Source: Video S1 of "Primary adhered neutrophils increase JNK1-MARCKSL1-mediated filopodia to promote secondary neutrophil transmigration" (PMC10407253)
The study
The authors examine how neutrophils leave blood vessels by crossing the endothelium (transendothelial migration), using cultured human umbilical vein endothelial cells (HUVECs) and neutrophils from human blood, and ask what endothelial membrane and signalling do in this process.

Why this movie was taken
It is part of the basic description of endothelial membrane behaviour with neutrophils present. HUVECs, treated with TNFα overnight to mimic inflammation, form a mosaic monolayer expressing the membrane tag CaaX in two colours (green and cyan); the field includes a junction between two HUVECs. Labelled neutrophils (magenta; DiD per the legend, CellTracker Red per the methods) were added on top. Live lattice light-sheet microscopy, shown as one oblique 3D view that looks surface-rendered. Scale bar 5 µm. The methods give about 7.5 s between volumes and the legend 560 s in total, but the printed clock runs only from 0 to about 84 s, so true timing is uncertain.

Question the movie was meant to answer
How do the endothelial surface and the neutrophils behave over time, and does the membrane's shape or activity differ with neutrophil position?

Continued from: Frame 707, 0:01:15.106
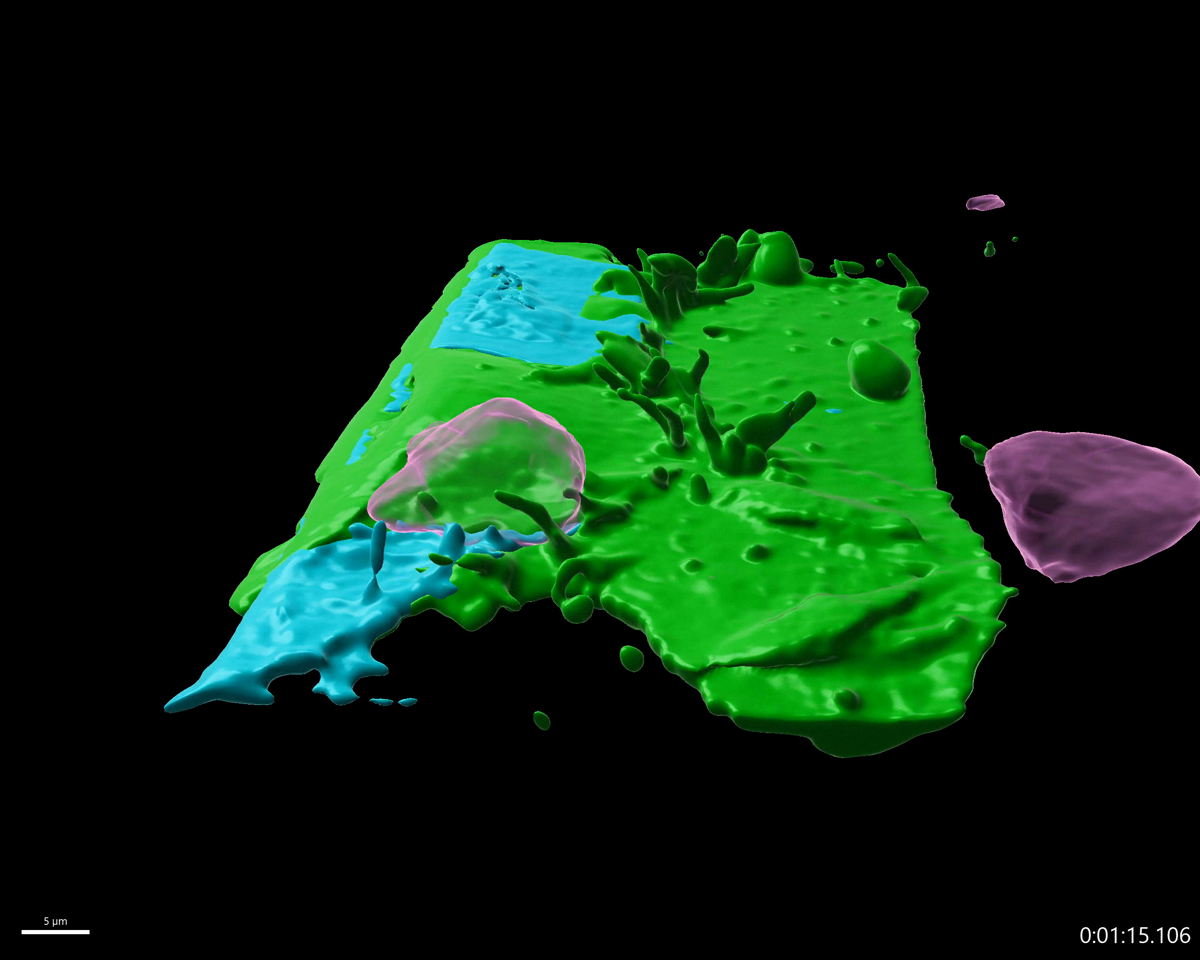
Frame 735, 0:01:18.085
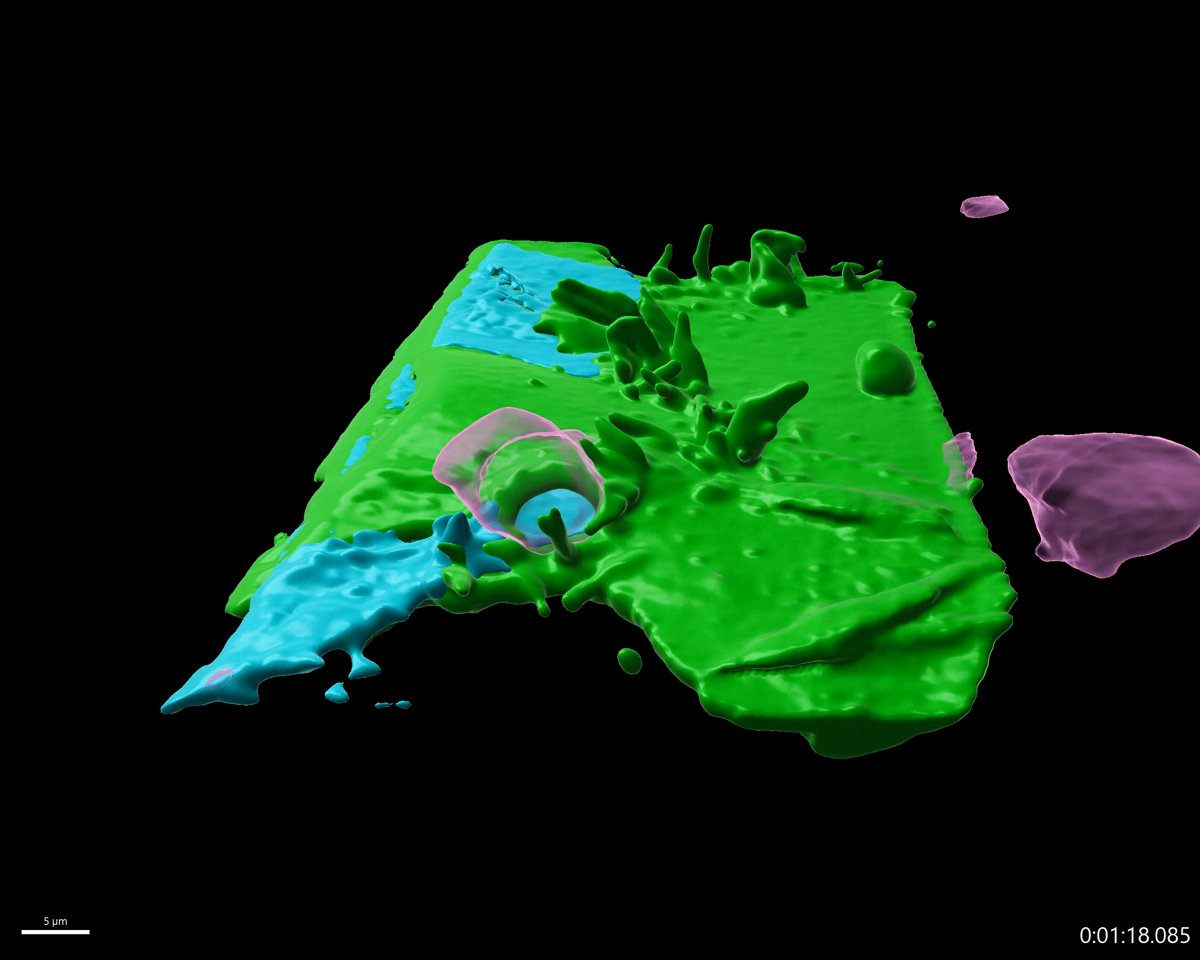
The large neutrophil is probably starting to cross. Its body narrows from about 16 to 12 µm and divides into an upper lobe and a rounded part set into a new opening in the belt cell, 6–8 µm wide, with the other-tagged HUVEC exposed at its floor. The opening appears within about one volume, after only shallow folds beneath the cell. It lies where the belt cell overlaps the marginal sheet, so the neutrophil could be entering between them or through the belt cell's body; a deep cup pressed into thin membrane is also possible. The divided body repeats the first neutrophil's exit, and the site is only about 7 µm from it in this view. In TNFα-treated HUVECs, later neutrophils often reuse such a junctional exit (PMC8437435).

Curved HUVEC fingers and sheets now rise around the opening's belt-facing rim, as folds and fingers did around the first, resembling the actin-rich cups described around transmigrating leukocytes. This repetition makes a local response to the neutrophil more convincing, though the distant belt also remodels, one finger cluster becoming a cup and then a blade.

The side neutrophil retreats about 2 µm. Flush neutrophil-label patches appear at the smooth lobe's margin and the marginal sheet's tip, possibly parts of cells beneath.

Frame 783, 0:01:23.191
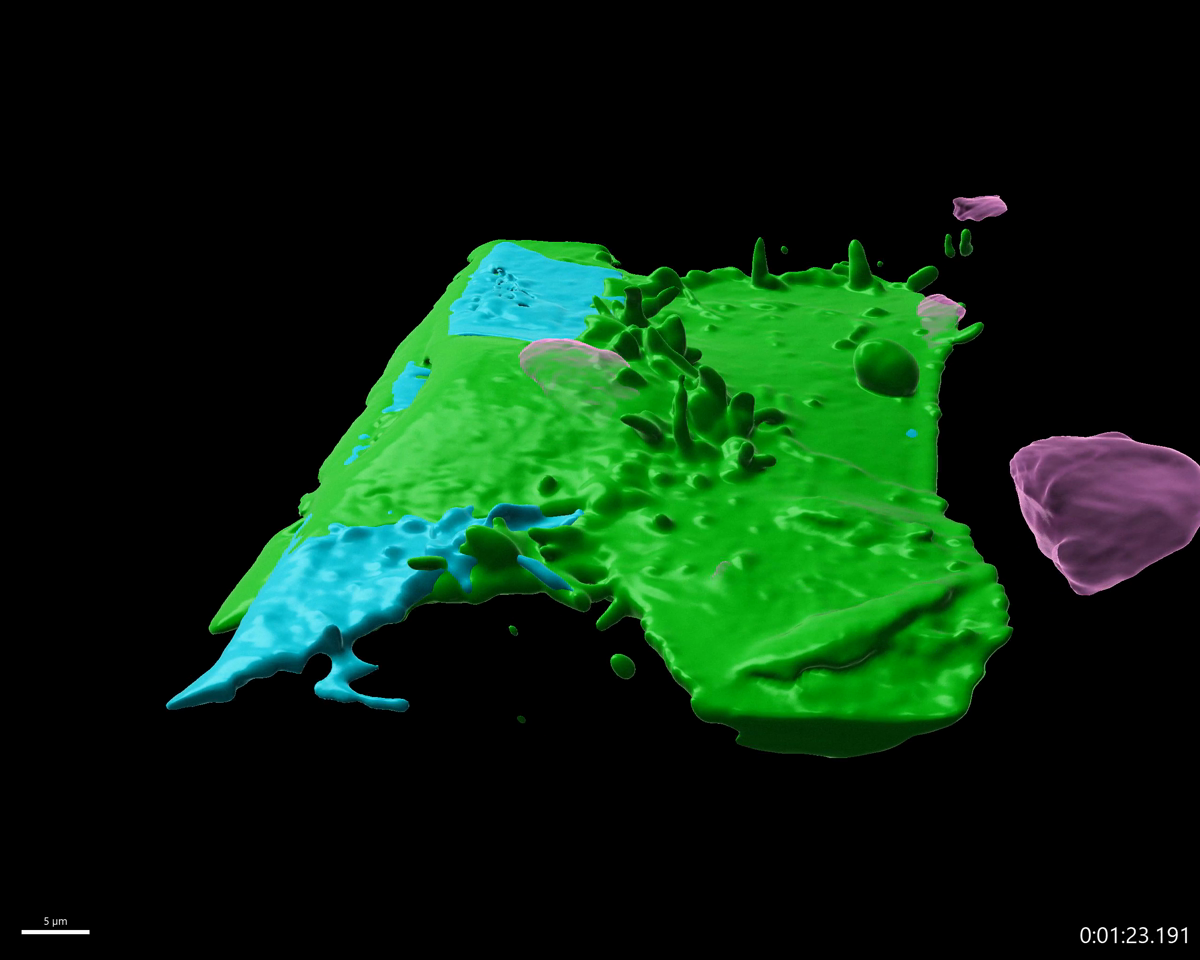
The large neutrophil has almost certainly crossed the endothelium and is now crawling beneath it. Its upper lobe is drawn down as the body spreads inward from the opening. The opening then narrows and, within about one volume, closes behind it. What remains is a flattened patch, flush with the HUVEC surface, that moves 8–9 µm toward the neighbour's border. Closure and continued migration make a mere cup unlikely. As the pore closes, the last neutrophil trace sits on the border between the belt cell and the marginal sheet, and the exposed floor becomes a strip continuous with that sheet. A route between the two cells and under the belt cell is therefore more likely than one through a cell body. Neutrophils in similar TNFα-treated monolayers preferentially pass beneath the cell that bears junctional protrusions (PMC8437435).

The curved fingers around the rim sink into low bumps as the pore seals, so that local response was brief. Elsewhere the belt's blades break into short fingers, which crowd mid-belt near the hidden neutrophil; signalling from below is possible, but this region was already active.

Another neutrophil portion moves along the smooth lobe's margin toward the far corner. Patches of the other-tagged HUVEC appear briefly in its wake, then shrink, perhaps underlying membrane exposed by its passage. The side neutrophil makes no net advance.

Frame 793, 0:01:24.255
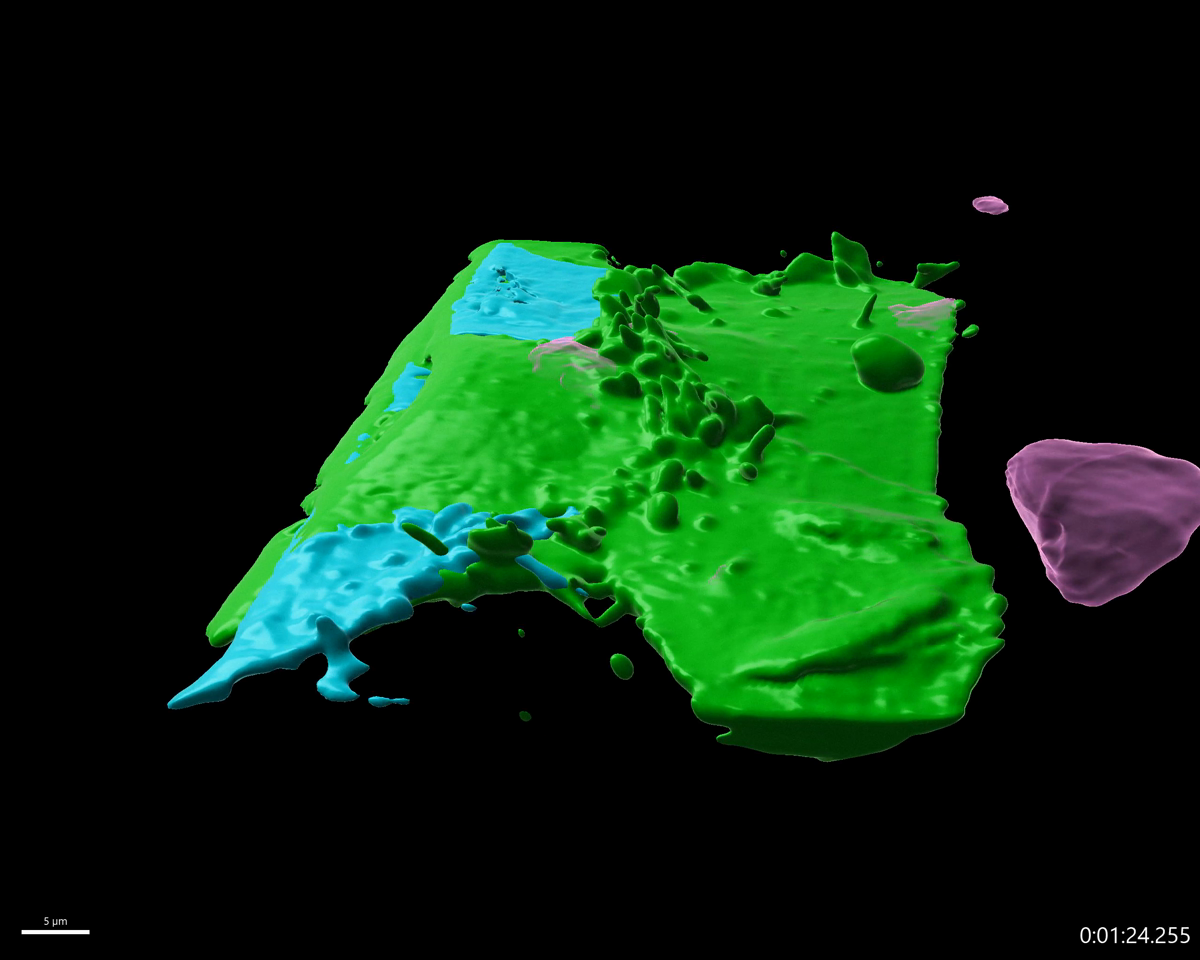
The crossed neutrophil now appears to lie deeper or flatter beneath the HUVEC. Its flush patch breaks into a thin crescent and fragments against the neighbour's border, with little net advance. The first crossing ended in similar fading patches. The pore stays sealed, so the endothelium closed behind the cell without a lasting gap. The neutrophil portion at the far corner likewise flattens into a faint patch, perhaps going under too, though no opening is visible.

The belt keeps remodelling: tall blades shorten into crowded, blunt lobes from the neighbour's corner to mid-belt, and new lobes rise nearer the gap. At the gap, a HUVEC strand closes into a small loop, perhaps fused or merely touching processes. The far border also exchanges upright fingers for broad blades.

Overall, ruffling is concentrated along the belt and some free edges. Neutrophils may add brief local responses, as around both pores, but visible contact is neither necessary nor sufficient for it.

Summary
TNFα-treated HUVECs form an adhesive but continually moving barrier, on which neutrophils search, drift past or cross. The printed clock advances only about 1 s per volume, so each clock second probably stands for 6.7 s (legend) to 7.5 s (methods).

A broad neutrophil searched near the marginal gap from 0:00, straddled an opening about 6 µm wide at 0:11–0:12, and was beneath the endothelium by about 0:14; its flush patches then travelled to the monolayer's side. A second and a third passed through (about 0:17–0:58), and a small one crossed the surface (about 1:05–1:14), none visibly transmigrating; all three went from the gap side to the far border. A large neutrophil arrived around 1:08, crawled inward, and entered an opening 6–8 µm wide by 1:18. By 1:21 the opening had sealed, and the cell remained as flush patches beneath the HUVEC.

Meanwhile, a belt running from the gap to the neighbour's border, probably a junction, kept raising fingers and sheets that merged, split and collapsed. Rapid actin turnover is the likely driver, although actin was unlabelled; comparable junctional protrusions in HUVECs depend on Rac1 and Arp3 (PMC8437435). Free edges ruffled too, and much of the cell-body membrane stayed smooth.

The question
The movie answers partly. Neutrophils move across the surface and most leave; two almost certainly cross (0:11–0:14 and 1:18–1:21), at the same end of the belt, about 7 µm apart in this view. The second probably passed between overlapping HUVECs. Endothelial membrane is dynamic throughout, but its activity follows the belt and edges better than visible neutrophil contact. The belt's raised membrane peaks around 0:33–0:36 with no whole neutrophil on it, while membrane under passing cells often stays smooth. A local difference appears at both pores, where folds and fingers crowd the rim and then subside. The belt also grew after the first crossing, so signals from a hidden neutrophil remain possible; other work reports livelier protrusions at an exit after its first use (PMC8437435). This movie has no neutrophil-free control. In three companion recordings no leukocyte body is visible, yet HUVECs still raise tall sheets and fingers, and TNFα alone is known to induce small apical protrusions (PMC4701507). A single view leaves depth uncertain.

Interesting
1. The neighbour's exposed area falls by about 70% between 0:00 and 1:24, while a surface mark within it shifts only 1–2 µm, so drift does not explain the loss. Raised sheets hide some of it, but its front border also recedes. The neighbour may be retracting, or the belt cell may be advancing over it, making the belt a migrating overlap. Good confidence in the loss, moderate in the cause. Test with VE-cadherin and both membranes in cross-section, with and without neutrophils.

2. Both crossing openings appear within about one volume and seal again within two or three, roughly 13–22 s, with brief fingers at the rim. This suggests an active sealing step limiting leakage; Rac1-driven ventral lamellipodia and RhoA-dependent actin rings are known candidates (PMC9827561). Fairly sure of closure, unsure of mechanism. Test with faster imaging, an F-actin reporter, Rac, Arp2/3 or RhoA inhibition, and a dextran tracer.

3. A bleb about 4–5 µm wide persists throughout and shifts roughly 15 µm from the neighbour's border toward the monolayer's side. Ordinary blebs usually retract within minutes, so it may be an injured-cell bleb or an attached vesicle or body. Persistence is clear; identity is a guess. Test with annexin V, ezrin and actin markers, and photobleaching for membrane continuity.

